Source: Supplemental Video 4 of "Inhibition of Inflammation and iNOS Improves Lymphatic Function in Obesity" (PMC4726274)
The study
The authors feed male C57BL/6NTac mice normal chow or a high fat diet (60% kcal from fat, 8-10 weeks; obese mice at least 40 g), treat them with anti-inflammatory agents or vehicle, and measure lymphatic transport and collecting vessel pumping.

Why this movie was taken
It is one of four representative movies (lean or obese, vehicle or topical tacrolimus, which inhibits T cells). By file order and caption this is the obese, tacrolimus-treated animal (0.1%, twice daily on the hindlimb for two weeks). Indocyanine green (ICG), a near-infrared dye taken up by lymphatic vessels, was injected into the right distal hind paw; the injection site is at top right. Single greyscale panel; bright is ICG signal. The mouse is under isoflurane on a heating pad. Imaging began 20 min after injection, one image every 8 s for 30 min, condensed to a 30 s movie; only the final 20 min was used for counting. No scale given.

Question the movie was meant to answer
Does ICG intensity along the hindlimb lymphatic collectors fluctuate over time, and how often?

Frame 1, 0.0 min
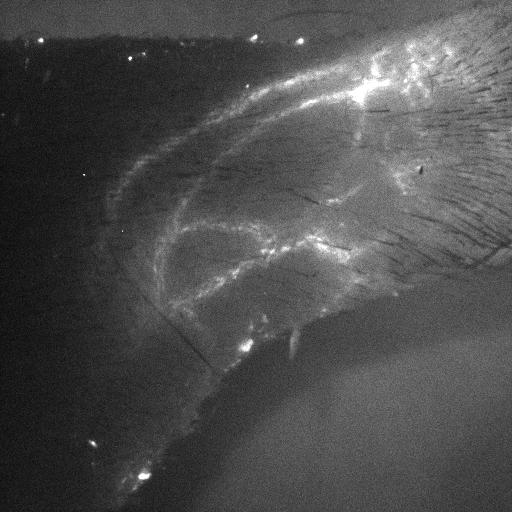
Lymphatic collectors are draining the hindlimb of an obese mouse. Normally, blind-ended initial lymphatics absorb interstitial fluid, here carrying ICG, and pass it to collectors. In collectors, lymphatic muscle cells fire spontaneously and squeeze each valve-bounded segment (lymphangion) in turn, while the valves keep lymph moving away from the paw. In other work, inflammatory cells around collectors make nitric oxide through iNOS, blunting the endothelial nitric oxide gradients that help coordinate this pumping. Tacrolimus blocks calcineurin, and so T cell activation, so the experiment asks whether pumping persists in obesity once that input is reduced. Each passing bolus should make local ICG signal rise and fall.

Twenty minutes after injection, the system is already loaded: two long collectors arch away from the paw, and a third, more irregular vessel lies nearer the opposite edge of the limb, with a looping branch that seems to link it to the inner arching collector. Uneven, beaded filling probably reflects lymphangions and valves, though overlying tissue could also cause it. Nearest the injection, a very bright junction and patchy network suggest concentrated dye in branching vessels, while the surrounding haze may be interstitial dye or scattered light. One frame cannot show whether any segment is contracting.

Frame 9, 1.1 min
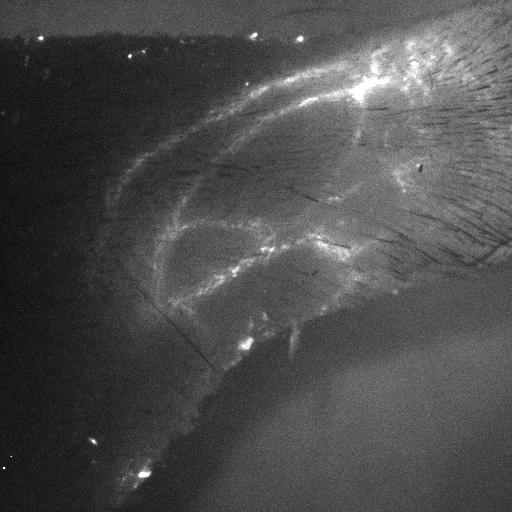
The irregular collector is already pumping in this first minute. Its segment just beyond the junction with the looping branch starts to lose dye at about 0.7 min, has lost more than half of its signal by 0.8 min, and is full again by 1.1 min. A quick, local loss followed by refilling is what a lymphangion does when its muscle contracts, ejects lymph and relaxes. On the paw side of the junction, the collector and the branch's curved far end flicker faster, dimming and recovering several times within the minute. That is probably also pumping, but so few images per stroke cannot fix its rate.

Both arching collectors keep their courses and beaded filling, with smaller fluctuations in the inner one, and no bolus can be followed along either. Steady average filling does not mean the pump has stopped, because inflow from the paw can refill segments as they empty. The whole limb drifts slowly, but drift moves all vessels together and cannot empty one segment alone. The bright junction near the injection stays intense, consistent with a persisting dye supply upstream.

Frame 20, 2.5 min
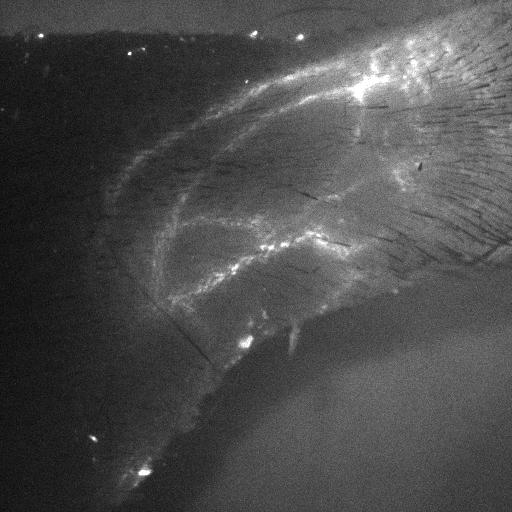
The irregular collector is beating on the paw side of its junction, while the segment beyond the junction stays full. The paw-side stretch and the branch's curved far end dim and recover repeatedly, about every 16 to 30 s, so the beads' dimming near 1.6 to 2.1 min and later brightening belong to a repeating cycle rather than one redistribution. The far end and the paw-side stretch tend to dim together, so they probably fill and empty as one connected unit. The start of the branch, next to the inner arching collector, tends to brighten when the far end empties, as if some lymph is pushed into it.

Opposite changes in adjoining parts of one small vessel cannot come from a uniform shift in illumination, and the limb's slow drift is far too gradual. Lymphatic muscle contraction is the likeliest cause. At one image every 8 s, each cycle is caught only two or three times, so the apparent rate of 2 to 3 per minute could be a faster beat seen slowly.

The inner arching collector is a little fainter and narrower in mid-course, while the outer one holds nearly steady. No bolus can be followed along either.

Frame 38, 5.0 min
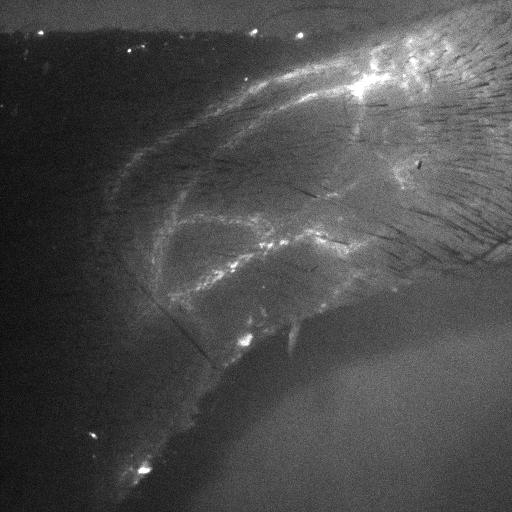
The looping branch's far end and the paw side of the irregular collector now beat regularly. Both dim near 2.8, 3.2, 3.6, 4.0 and 4.4 min and refill between, about every 24 s, so the fade at 2.5 min was one stroke in a series. The start of the branch brightens as the far end dims, which suggests that each squeeze pushes some lymph sideways into the link with the inner arching collector. A spacing of three images per cycle gives an apparent 2.5 strokes per minute, but sampling every 8 s would make a true 5 per minute look the same.

The irregular collector beyond the junction stays full throughout. Its muscle may be quiet, or inflow may replace what it ejects between images. The contrast with the active stretch just upstream argues that neighbouring lymphangions need not fire together.

In the inner arching collector, the stretch beyond the bright junction brightens and dims on its own faster schedule, and its mid-course is fainter at 5.0 min. Lymph may be held upstream of a valve or a narrowed lymphangion at that moment. The outer collector stays filled with little change.

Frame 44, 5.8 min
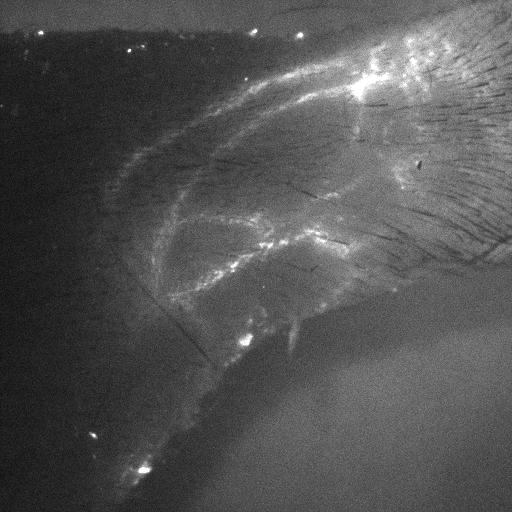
The inner arching collector now carries dye through the mid-course stretch that looked faint at 5.0 min. That stretch begins to show at about 5.1 to 5.2 min, and by 5.4 min the vessel is nearly continuous from the bright junction down toward the looping branch, remaining so at 5.8 min. The likeliest reading is that lymph held upstream has passed into a previously emptied or narrowed lymphangion, which would make the earlier gap a filling state rather than a permanent block. The paw-side stretch brightens and dims from one image to the next over the same period, so it is probably contracting behind this transfer.

The looping branch's far end and the paw side of the irregular collector keep beating, each dimming and refilling within the interval, while the irregular collector beyond the junction and the outer collector stay filled. The whole field, skin included, brightens by nearly a tenth at 5.8 min; that is a change in illumination or exposure, not extra dye. No discrete bolus can be followed from one stretch to the next, and the fast fluctuations remain too coarsely sampled for a true rate.

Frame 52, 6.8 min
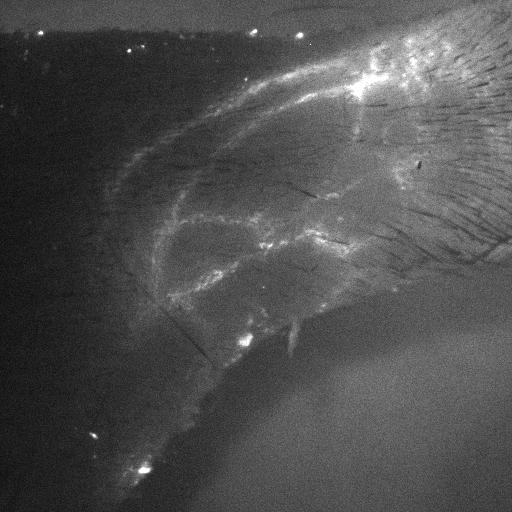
One short segment of the irregular collector, just beyond its junction with the looping branch, empties in a local contraction. It was filled and beaded at 6.7 min, but at 6.8 min it is nearly dark, having lost about three quarters of its signal in one 8 s step, while the beads at the junction and the dye farther along remain. A drop this abrupt and confined fits lymphatic muscle squeezing one lymphangion, with valves helping to bound the emptied stretch.

The same segment lost about half its signal at 5.9 min and had refilled by 6.2 min, so the stretch beyond the junction has now joined the pumping already seen on its paw side. Two strokes 0.9 min apart suggest repeated pumping but do not yet establish a rate. Both times the paw side dims with it and the start of the looping branch looks slightly brighter, as if some lymph is pushed into it. Skin movement is a poor explanation, because the hairs beside the segment hold still while it empties.

The inner arching collector's paw-side stretch also dims and recovers about twice, on its own schedule, while the outer collector stays filled. No travelling bolus is resolved.

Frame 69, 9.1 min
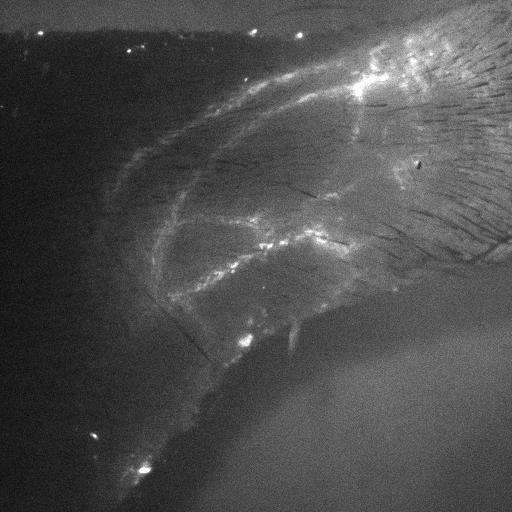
The irregular collector is now pumping repeatedly. The segment just beyond its branch junction refills after 6.8 min, then empties again at 7.5, 8.2 and 8.7 min, each time losing most of its dye within one 8 s step and taking roughly 15 to 30 s to refill. Fast ejection and slow refilling are what a contracting lymphangion produces as its muscle squeezes and then relaxes. Strokes come about every 30 to 40 s here. At 9.1 min the segment is in its full phase, nearly continuous with the junction. The start of the branch is fainter when the collector is full and brighter when it empties, which suggests that a little lymph is pushed into the branch.

The outer collector also starts to beat. Its paw-side stretch dims abruptly at 7.5 min, recovers only partly, and then dims every 24 s, at 7.9, 8.3, 8.7 and 9.1 min. That spacing gives an apparent 2.5 strokes per minute, although a faster beat sampled every 8 s could look identical.

The inner arching collector pulses too, its paw-side stretch weakening about five times, so its dimming after 8.3 min is part of a cycle. Three vessels beating on different schedules argue against a shared skin shift.

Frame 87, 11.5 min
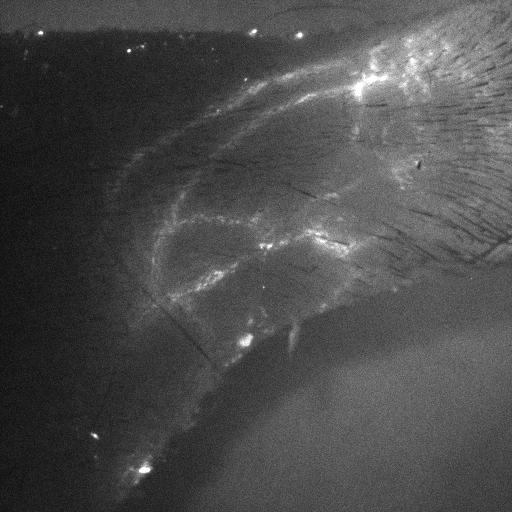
The irregular collector keeps pumping. The segment just beyond its junction with the looping branch empties at 9.8 min and again at 10.2 min, refills and stays full from about 10.8 to 11.3 min, then empties at 11.5 min, while the junction beads and the dye farther along remain. The pause of more than a minute before the last stroke shows that its pacemaker is uneven, since the earlier strokes came 30 to 60 s apart. When the segment empties at 11.5 min, a faint streak appears past where the vessels converge, which probably is the ejected lymph moving onward, away from the paw. The branch's far end dims with the segment and its start brightens slightly, so part of the bolus may also go sideways.

The hairs beside the segment do not move as it empties, so muscle contraction is a better explanation than a breathing-related skin shift.

The outer collector keeps beating in its paw-side stretch, dimming about every 16 to 24 s, and the whole vessel is slowly getting fainter, so less dye is reaching it. The inner arching collector's paw-side stretch also continues to fluctuate.

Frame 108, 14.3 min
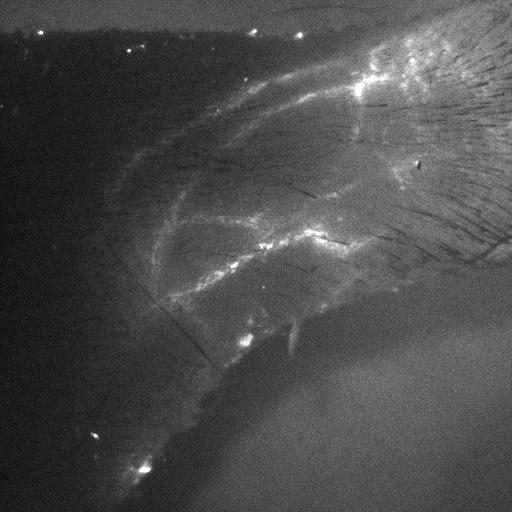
The irregular collector continues to pump just beyond its junction with the looping branch. After the stroke at 11.5 min it refills, empties at 12.3 min, partly refills, empties again by 12.7 to 12.8 min, recovers fully by about 13.0 min, and empties once more at 13.9 min before becoming continuous again at 14.3 min. These are deep strokes, the deepest removing about four fifths of the local signal, and their spacing of roughly half a minute to more than a minute shows a working but irregular pump. Repeated recovery means the segment is neither blocked nor permanently drained.

The branch's far end is clearer when the collector is full and fades when it empties. That in-phase behaviour suggests that the two belong to one contracting unit, with the start of the branch receiving a little lymph at each stroke.

The outer collector also keeps beating, its paw-side stretch dimming six times in the interval, and it has become distinctly fainter, most clearly in its far stretch. Its average dye load is falling. In the inner arching collector, the mid-course fills and empties briefly several times, so its gap at 14.3 min is one phase of a cycle rather than a lasting interruption.

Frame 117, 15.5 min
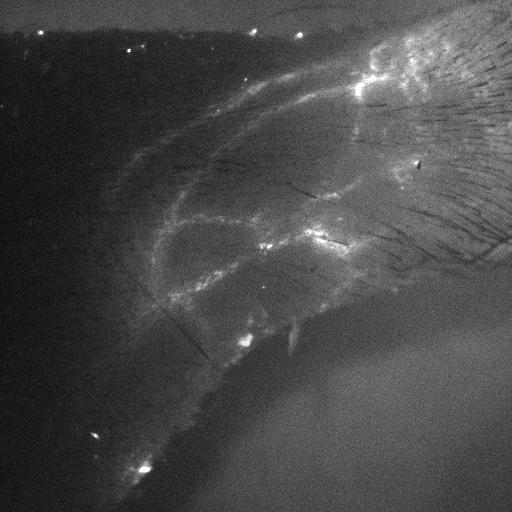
The irregular collector delivers two more strokes, emptying just beyond the branch junction at 14.9 and 15.5 min and refilling between. As it empties, faint dye brightens past where the vessels converge, which fits lymph being ejected onward, away from the paw. The branch's far end fades with the collector, as it did at 14.5 min in a weaker stroke that emptied the paw side and junction but spared the stretch beyond.

The inner arching collector now holds dye through its mid-course gap, forming an unbroken line from the bright junction to the looping branch. The gap nearly closed at 14.5 min, reopened by 15.0 min and stayed open at 15.3 min, then closed between 15.3 and 15.5 min. Its paw-side stretch dimmed in the same step, as expected if that stretch contracted and moved its lymph into the lymphangion ahead. Both vessels changed together this time, but they often do not, and the overlying hairs hold still, so coincident contractions explain it better than skin movement.

The outer collector is fainter than at the start and still beats in its paw-side stretch. These three vessels are pumping, each at its own uneven pace.

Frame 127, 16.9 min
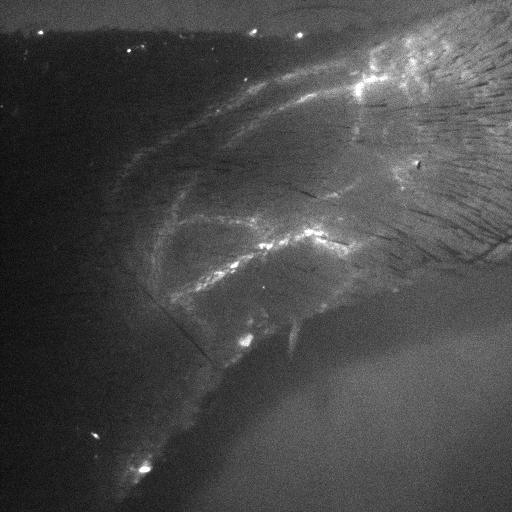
The irregular collector refills just beyond its branch junction by 15.8 min, about 16 s after it looked empty, and then stays loaded. Its stretch near where the vessels converge is still faint at 15.8 min but returns by 16.2 to 16.5 min, and the collector is bright and continuous at 16.9 min. Lymph re-entering a relaxed lymphangion and then filling the next stretch would give this order, though no moving front is resolved. Over a minute passes without another stroke, one of its longer pauses, while its average filling rises.

The inner arching collector loses its mid-course dye by 15.8 min while the stretch upstream begins to refill. At the same time its stretch near the looping branch brightens briefly, probably the bolus that bridged the gap at 15.5 min arriving downstream. Its paw-side stretch then dims and refills twice more, with the mid-course reconnecting for a moment and opening again by 16.9 min, all while the irregular collector stays full.

The outer collector's paw-side stretch also dims three times, so it is pumping although it is fainter than at the start. Because the vessels act independently and the hairs do not shift, separate muscle contractions explain them best.

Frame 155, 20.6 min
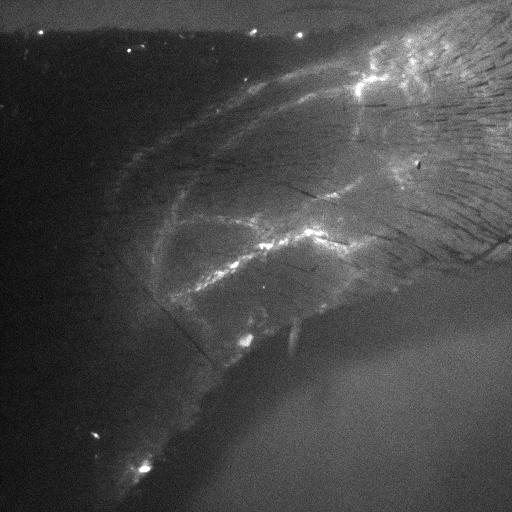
The irregular collector makes one more deep stroke and then changes behaviour. At 17.0 min, one image after it looked full, the segment beyond the branch junction empties again, and the inner arching collector brightens near the start of the looping branch in the same step, perhaps receiving some of the ejected lymph. The segment refills by about 17.4 min. From then on it fills steadily, with no further emptying by 20.6 min. Its muscle may have stopped contracting, or strokes may have become too weak or too quick to show.

The inner arching collector keeps pulsing. Its mid-course gap fills and clears about six times between 16.9 and 20.6 min, so the bridged and open views are phases of a faster cycle. Near 20.6 min the paw-side stretch dims as dye enters the gap, which is the pattern of lymph being pushed forward from one lymphangion into the next.

The short isolated segment gradually becomes brighter and longer, and now dims and recovers repeatedly, so it is probably another small collector that is filling and beginning to pump. The outer collector still beats in its paw-side stretch and is near its faintest. The crease and hairs barely move, so skin movement cannot produce these changes.

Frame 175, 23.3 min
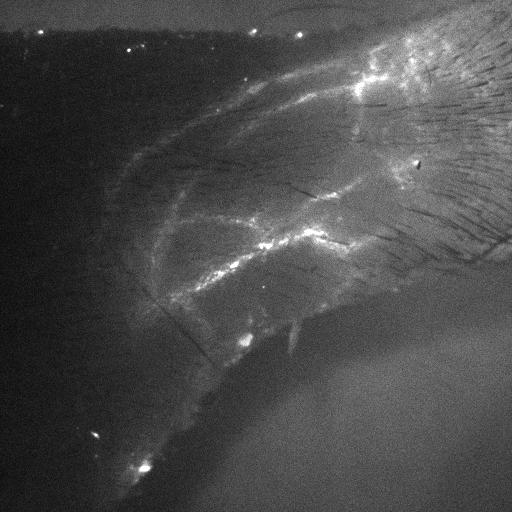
The inner arching collector pushes lymph forward through its mid-course in discrete strokes. At 21.7, 22.5 and 23.0 min the stretch just past the bright junction dims sharply, and in the same image dye spans the gap, making the vessel nearly continuous; by the next image the gap has opened again and the paw-side stretch is refilling. Loss upstream with simultaneous gain just ahead is direct evidence of antegrade transfer, as when one lymphangion contracts and its lymph passes through a valve into the next. At 23.3 min the vessel is in its refilling phase, bright near the paw with the gap open. The dye is thus delivered in short pulses roughly 30 to 50 s apart, not held back for minutes, and strokes briefer than the 8 s sampling could be missed.

The hairs over this stretch move too little to cover and uncover the vessel in this way.

The irregular collector stays filled throughout, with no emptying. Faint dye is present past the convergence, possibly lymph moving onward. The isolated segment keeps brightening and dimming. The outer collector still beats, with wider swings in the stretch next to its paw-side part.

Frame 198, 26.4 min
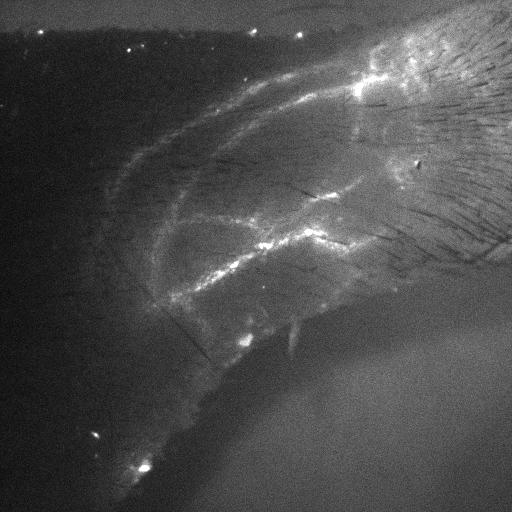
The inner arching collector goes from pulsed to more continuous filling. Strokes at 23.6 and 24.4 min again empty the paw-side stretch as dye fills the mid-course, but the gap then clears less between strokes, and by 26.4 min the vessel stays loaded through it. Further strokes at about 25.0, 25.4, 25.8 and 26.3 min now dim the paw-side stretch and the mid-course together, so the contracting unit seems to have grown to include the former gap. More inflow from the paw would explain both changes, since in other work raised pressure speeds contraction of mouse hindlimb collectors (PMC12632312).

The outer collector brightens along its length, reversing its earlier slow fading, and its paw-side stretch dims about eight times in the interval. Both arching collectors are therefore receiving more dye and pumping more often than a few minutes ago. Skin movement is unlikely, because the hairs and crease shift very little.

The irregular collector stays filled without a stroke, and the isolated segment continues to brighten and dim. Spacing of two to five images per stroke gives an apparent rate of about two to three per minute in the arching collectors, which may underestimate a faster beat.

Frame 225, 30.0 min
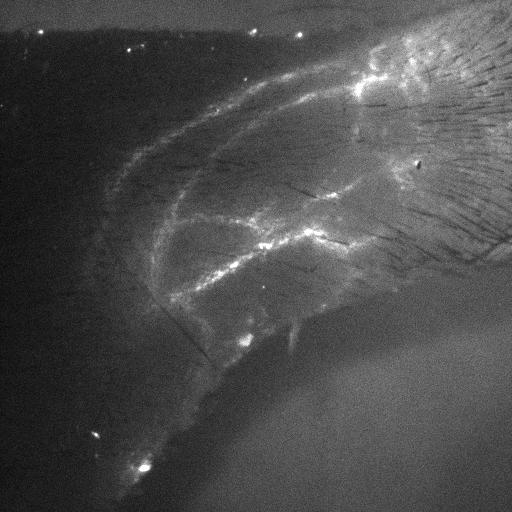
Both arching collectors end the recording well loaded and pumping strongly. The inner one's paw-side stretch and mid-course lose dye together at about 27.2, 28.1, 28.5, 29.1 and 29.5 min, refilling each time, and lose about half of their signal again in the last image, at 30.0 min. The dimness at 29.5 and at 30.0 min is therefore two separate strokes with a full refill between. Meanwhile the stretch near the looping branch becomes clearly brighter than at 26.4 min and stays so, as expected if each stroke moves lymph forward into it.

The outer collector is more continuous, its loading has risen, and its swings are the largest of the movie, so more dye is entering and being ejected. The short isolated segment also dims and recovers several times; its fade near 29.5 min is one of these pulses. The irregular collector remains full without emptying.

Over 30 min, then, local ICG signal fluctuates in all the collectors. The irregular one pumped in deep, uneven strokes and then stopped visibly emptying, while the arching ones became more active late. Without a fair comparison between groups, nothing here can be credited to tacrolimus.

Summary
Initial lymphatics absorb interstitial fluid carrying ICG and pass it to collectors, where lymphatic muscle normally squeezes successive lymphangions while valves limit backflow. In this obese, tacrolimus-treated mouse, two arching collectors, a beaded irregular collector and a looping branch were already loaded at 0.0 min, and all of them pulsed.

The irregular collector emptied just beyond its branch junction at 0.8 min and then 14 times between 5.9 and 17.0 min, usually losing about two thirds or more of its local signal within 8 s and refilling over roughly 15 to 30 s. Dye past the convergence tended to brighten as it emptied, so lymph was probably ejected onward. After 17.4 min it stayed full. The inner arching collector pulsed throughout; at 21.7, 22.5 and 23.0 min its paw-side stretch emptied exactly as its mid-course gap filled, which is antegrade transfer. The outer collector began beating at 7.5 min, faded until about 14 to 22 min, then brightened and pulsed more strongly. Hairs and crease moved too little to explain these changes.

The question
Yes. Local ICG intensity fluctuates along the collectors: compare the irregular collector at 6.7 and 6.8 min, or the inner collector at 22.4 and 22.5 min.

How often depends on the vessel and segment. In the final 20 min, the irregular collector emptied beyond its junction 8 times, all before 17.1 min (0.4 per minute overall, about 1 per minute while active). The inner collector's paw-side stretch dimmed about 24 times (1.2 per minute) and the outer one's about 38 times (1.9 per minute). Weak strokes make these counts approximate. The faster rates are apparent: with one image every 8 s, a rhythm near 2.5 per minute could be a true 5 per minute. In other work, mouse hindlimb collectors contracted about 9 times per minute on chow and 4 on high fat diet, under different anaesthesia (PMC3979858). One animal cannot show a tacrolimus effect. The companion lean, tacrolimus-treated movie shows much larger swings, while the two vehicle movies have vessels too dim for a fair count.

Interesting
1. The irregular collector changes from deep, uneven strokes to sustained filling after 17 min, as its signal rises by about half. Its muscle may have stopped, outflow may be impeded, or strokes may be too shallow or quick to see. In other work higher pressure speeds these vessels (PMC12632312), so silence in a full vessel is unexpected. Confidence is high in the change and low in the cause; some beads saturate late, but unsaturated stretches are steady too. Faster imaging of diameter, with pressure measurement, would test this.

2. The inner collector's contracting unit seems to grow. Until about 24.4 min its mid-course often fills as the paw-side stretch empties; later both empty together and the next stretch fills. Better coupling between lymphangions, or higher filling pressure, could do this. Confidence is moderate. Intravital imaging of muscle calcium and valves would separate these causes.

3. The dye supply seems to fall and then return. The saturated junction near the paw shrinks from a broad patch at 0.0 min to a thin hook at about 22 min, then spreads again by 28 min, as the outer collector fades and recovers. A second wave of uptake from the paw, or a change in which vessel drains it, could explain both. Confidence is moderate. Unsaturated, longer recordings including the paw and draining node would test this.

